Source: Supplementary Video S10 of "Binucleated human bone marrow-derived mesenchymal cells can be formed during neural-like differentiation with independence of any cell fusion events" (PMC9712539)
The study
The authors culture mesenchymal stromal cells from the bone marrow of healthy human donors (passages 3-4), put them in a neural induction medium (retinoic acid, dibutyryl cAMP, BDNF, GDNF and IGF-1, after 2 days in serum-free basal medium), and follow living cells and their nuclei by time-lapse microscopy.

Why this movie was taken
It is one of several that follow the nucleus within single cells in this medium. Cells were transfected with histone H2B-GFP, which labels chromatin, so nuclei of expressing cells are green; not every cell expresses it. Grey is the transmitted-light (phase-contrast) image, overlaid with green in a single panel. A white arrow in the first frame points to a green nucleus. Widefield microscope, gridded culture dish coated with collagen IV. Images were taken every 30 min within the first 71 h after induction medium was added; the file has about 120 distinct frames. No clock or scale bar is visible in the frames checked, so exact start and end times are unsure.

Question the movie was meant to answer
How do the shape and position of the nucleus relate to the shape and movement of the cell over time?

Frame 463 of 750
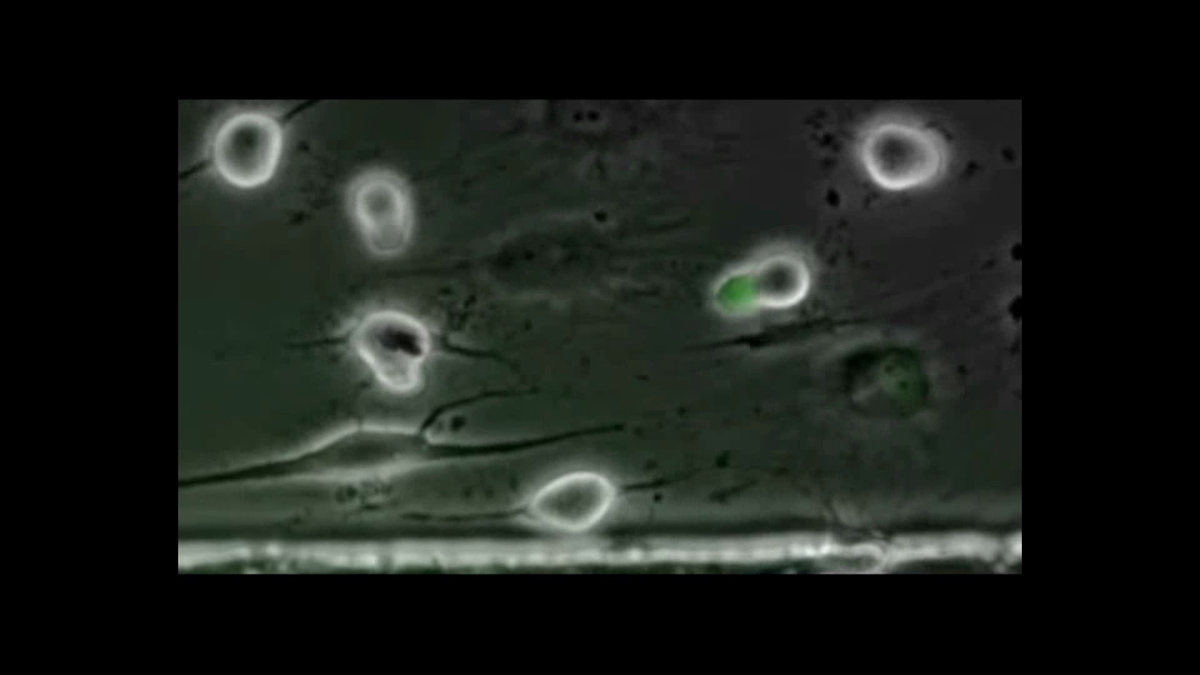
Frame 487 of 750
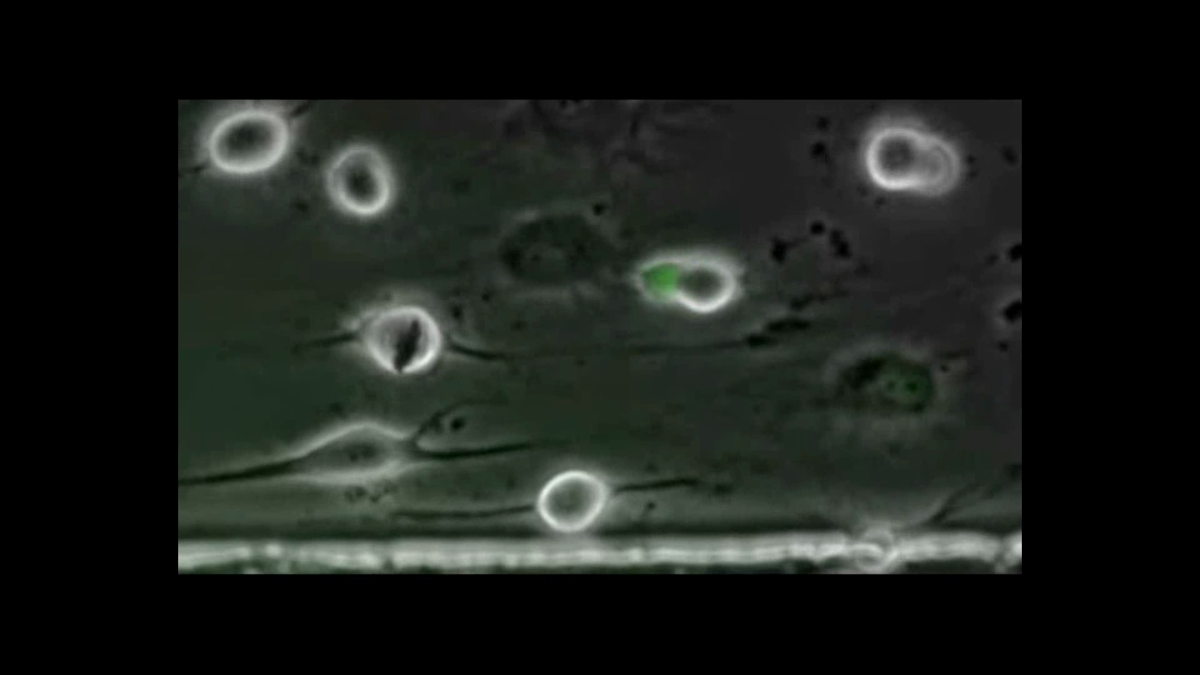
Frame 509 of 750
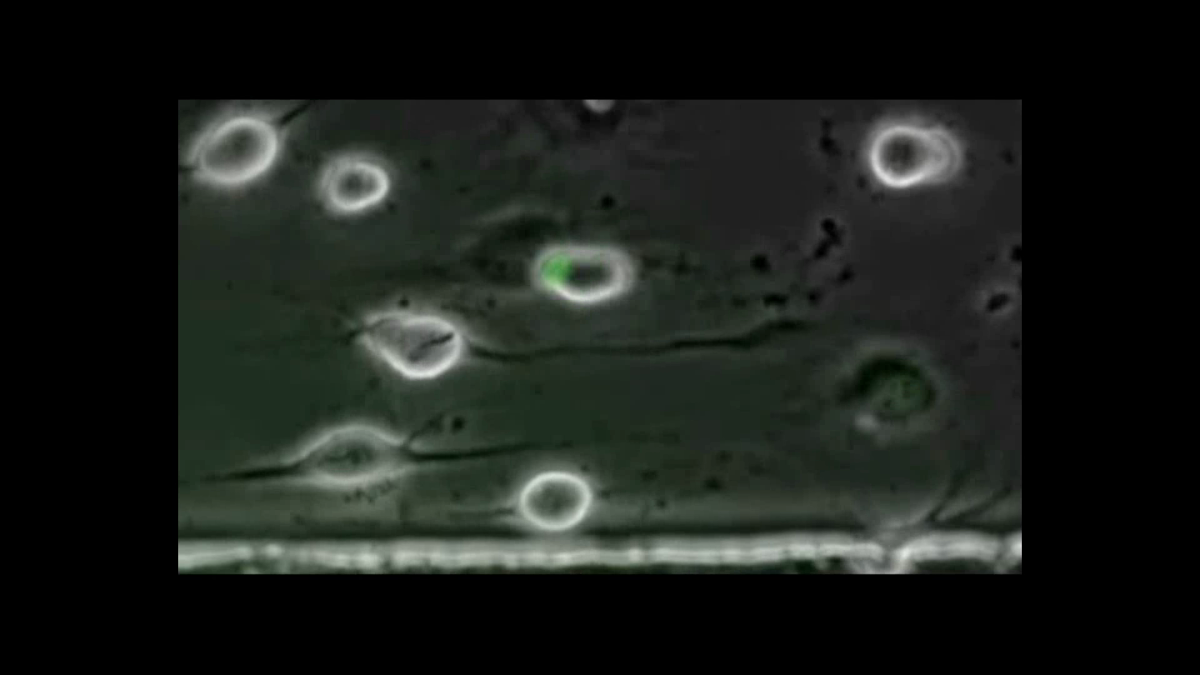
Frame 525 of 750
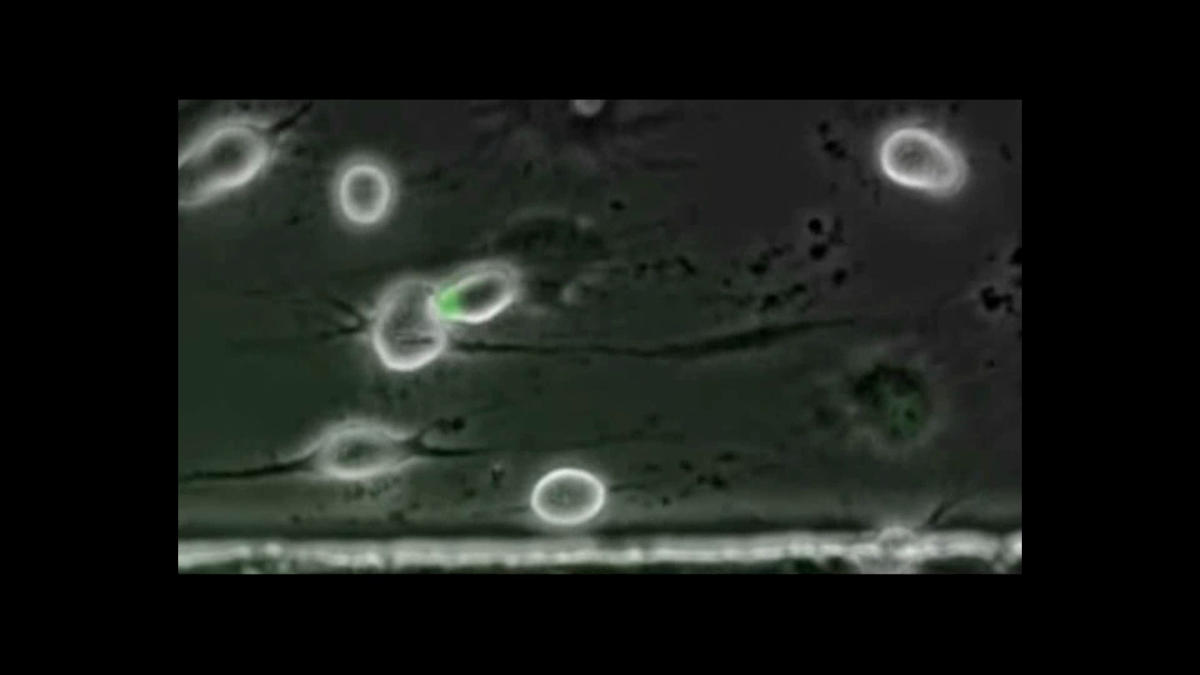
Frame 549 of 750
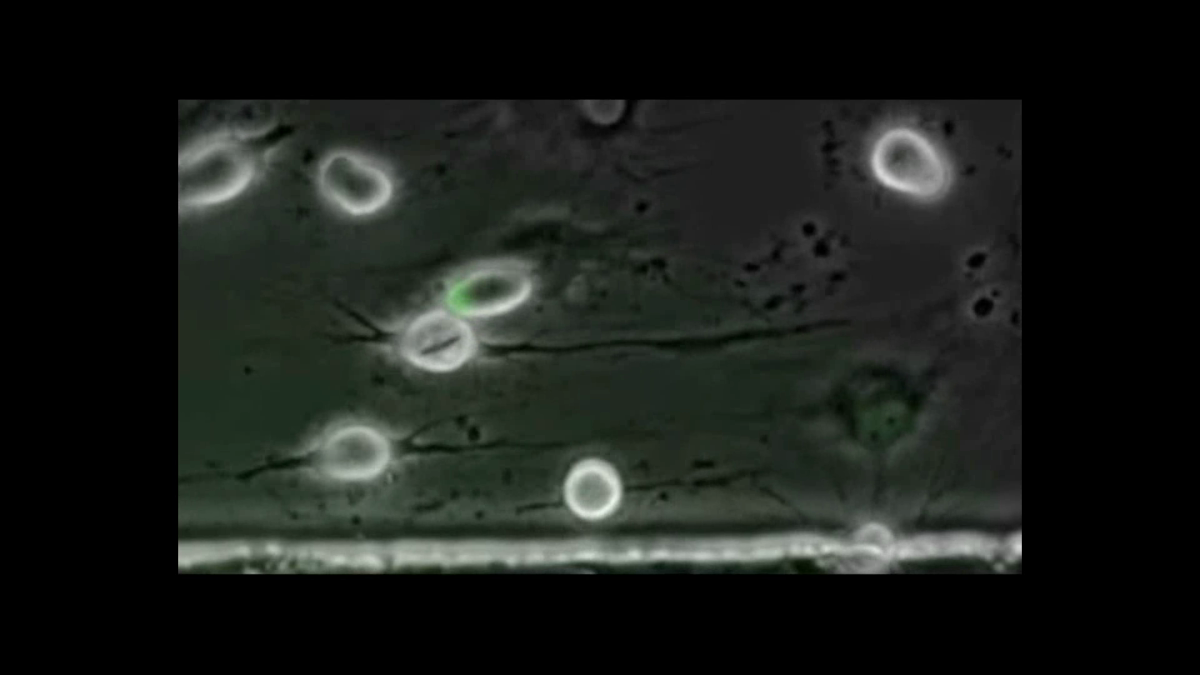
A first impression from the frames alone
A rounded, almost armless cell migrates nucleus-first for many hours and regains the same heading after a collision. Seen: the H2B-GFP mass caps the leading end in almost every moving image. The cell covers roughly six body lengths, stalls and pivots against the inclusion-bearing cell (525-633), then resumes nucleus-first travel in its former direction. Other rounded cells give a control against bulk flow: the cell beside the grid line wanders back and forth, and the upper-left rounded cell ends displaced the opposite way. Known: spread mesenchymal cells usually migrate with the nucleus behind the leading lamella. Inference: this is a polarized amoeboid-like mode in which the nucleus may act as a front piston or be pushed by rear contraction. The same heading before and after the collision suggests either cell-intrinsic polarity or guidance by the aligned substrate or flat cells beneath. Passive rolling would not be expected to keep the nucleus in front.

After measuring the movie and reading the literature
Rounded stem cell travels with nucleus in front
One rounded human bone-marrow stromal cell crossed the field with its nucleus in front in two runs, as the authors already report, but lost that arrangement while touching a neighbour, and in two of the three other movies measured the nucleus did not reliably lead.

This concerns one cell and one collision, and its main point is already in the source paper. No force mechanism can be tested: there is no cytoskeletal marker and images are 30 minutes apart.

The arrowed cell rounds up, keeps its nucleus on its left for about 18 hours while hardly moving, then crosses the field leftward, 5-6 body lengths in about 19 hours. In two free runs all 18 steps above 10 px went toward the side holding the nucleus (7 of 7, then 11 of 11; median angles 9 and 18 degrees), and other step cut-offs agree. Drift was under 3 px, and four neighbours ended displaced right, so the cell was not carried by flow. The caution is that both nucleus and travel point left most of the time: across the whole trip the agreement (0.69) scarcely exceeds the best time-shifted value (0.67).

Contact is not a simple stall. The cell shifts about 87 px right, first with the nucleus behind, then with it turned down beside the neighbour, which also shifts right. A push is the simplest reading; active retreat is possible. Travel then resumes leftward. With the layer's texture lying near horizontal, though weakly, that is little evidence for memory of direction.

The rule is not general. S12's lobed cell agrees, 9 of 12 steps. In S11 and S6, points placed by hand hourly show the nucleus on the forward side before only 5 of 13 and 7 of 13 steps, and after 10 of 13 in each; the latter exceeds a time-shift null only in S11. One S6 cell moves for about 2.5 hours with its nucleus behind. Hand placement and one cell per movie limit this.

The authors state nucleus-first migration, and Fig. 7a shows this same cell through its collision. Fig. 4 samples the S6 cell hours apart. The group's 2024 paper repeats the claim and shows nuclei moving in stationary cells. A forward nucleus is known in Dictyostelium and fast leukocytes. What remains is a qualification: front position goes with sustained runs in two cells and fails to predict steps in two others. Following many cells every 1-2 minutes, with a centrosome label and an unaligned substrate, would show whether the nucleus steers or follows.

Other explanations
1. Bulk flow or stage drift: rejected (<2%); drift under 3 px, four neighbours shift right.
2. Passive rolling: about 5% for the free runs (nucleus stays leftward); not excluded for the swings during contact.
3. Guidance by the aligned layer sets the axis: about 60% as a contributor. For: mean texture axis in the first image is about 4 deg from horizontal and the runs lie about 1 and 16 deg from it. Against: that alignment is weak (coherence 0.26), and there is no unaligned control.
4. Cell-intrinsic memory of direction: about 15%. The nucleus leaves the left side around frames 573-589 and later returns; the same way along one axis is close to a coin toss.
5. The nucleus wanders independently and is at the front only in chosen runs: about 35% as the full account. For: S11, S6, and the weak shift test in S10. Against: 18/18 in S10 and 9/12 in S12.
6. Measurement bias from a shared centre error: unlikely to explain S10, since nucleus steps give 20/20 in the free runs; it may inflate the 'after' counts in S11 and S6.
7. Active retreat after contact rather than a push: about 35%.

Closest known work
Nearest: PMC9712539 (source, opened): same cell, same claim; lacks angles, controls and counterexamples.
PMC10848534 (Bueno 2024, passages opened): same group and cells; repeats nucleus-at-front, shows nuclei moving in non-migrating cells and protrusions toward other cells, which fits the nucleus turning to the neighbour here. No step-angle test in the passages read.
PMC9179490 (passages opened): Dictyostelium keep the nucleus toward the expanding front, centrosome behind, and the paper describes the same for fast leukocytes; different cells.
Seen only in search results: PMC12307229 (leukocytes use a forward nucleus as probe), PMC7480866 (rear-squeezing model), PMC3773336 (contact inhibition on lines).
Left as new: only the qualification, that front position is lost in contact (n=1) and is not reliable in S11 and S6 (2 cells).

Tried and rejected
Automatic segmentation of the other movies gave only short tracks; S12 was good enough for the arrowed cell, S11 and S6 were replaced by hand-placed points. Remaining automatic pieces are mixed: S11 3/3 and 1/1; S12 two small pieces 1/1 and 0/1; a second S6 cell 2/3, 1/4, 1/4 (outlines cover only part of it) and another S6 piece 0/2; none is relied on. Automatic neighbour following jumped between objects; positions read from a check. Watershed could not split the touching cells. Grid-line drift check returned no value. Dropped: the firm claim of a passive push, and 'same heading' as evidence of memory.

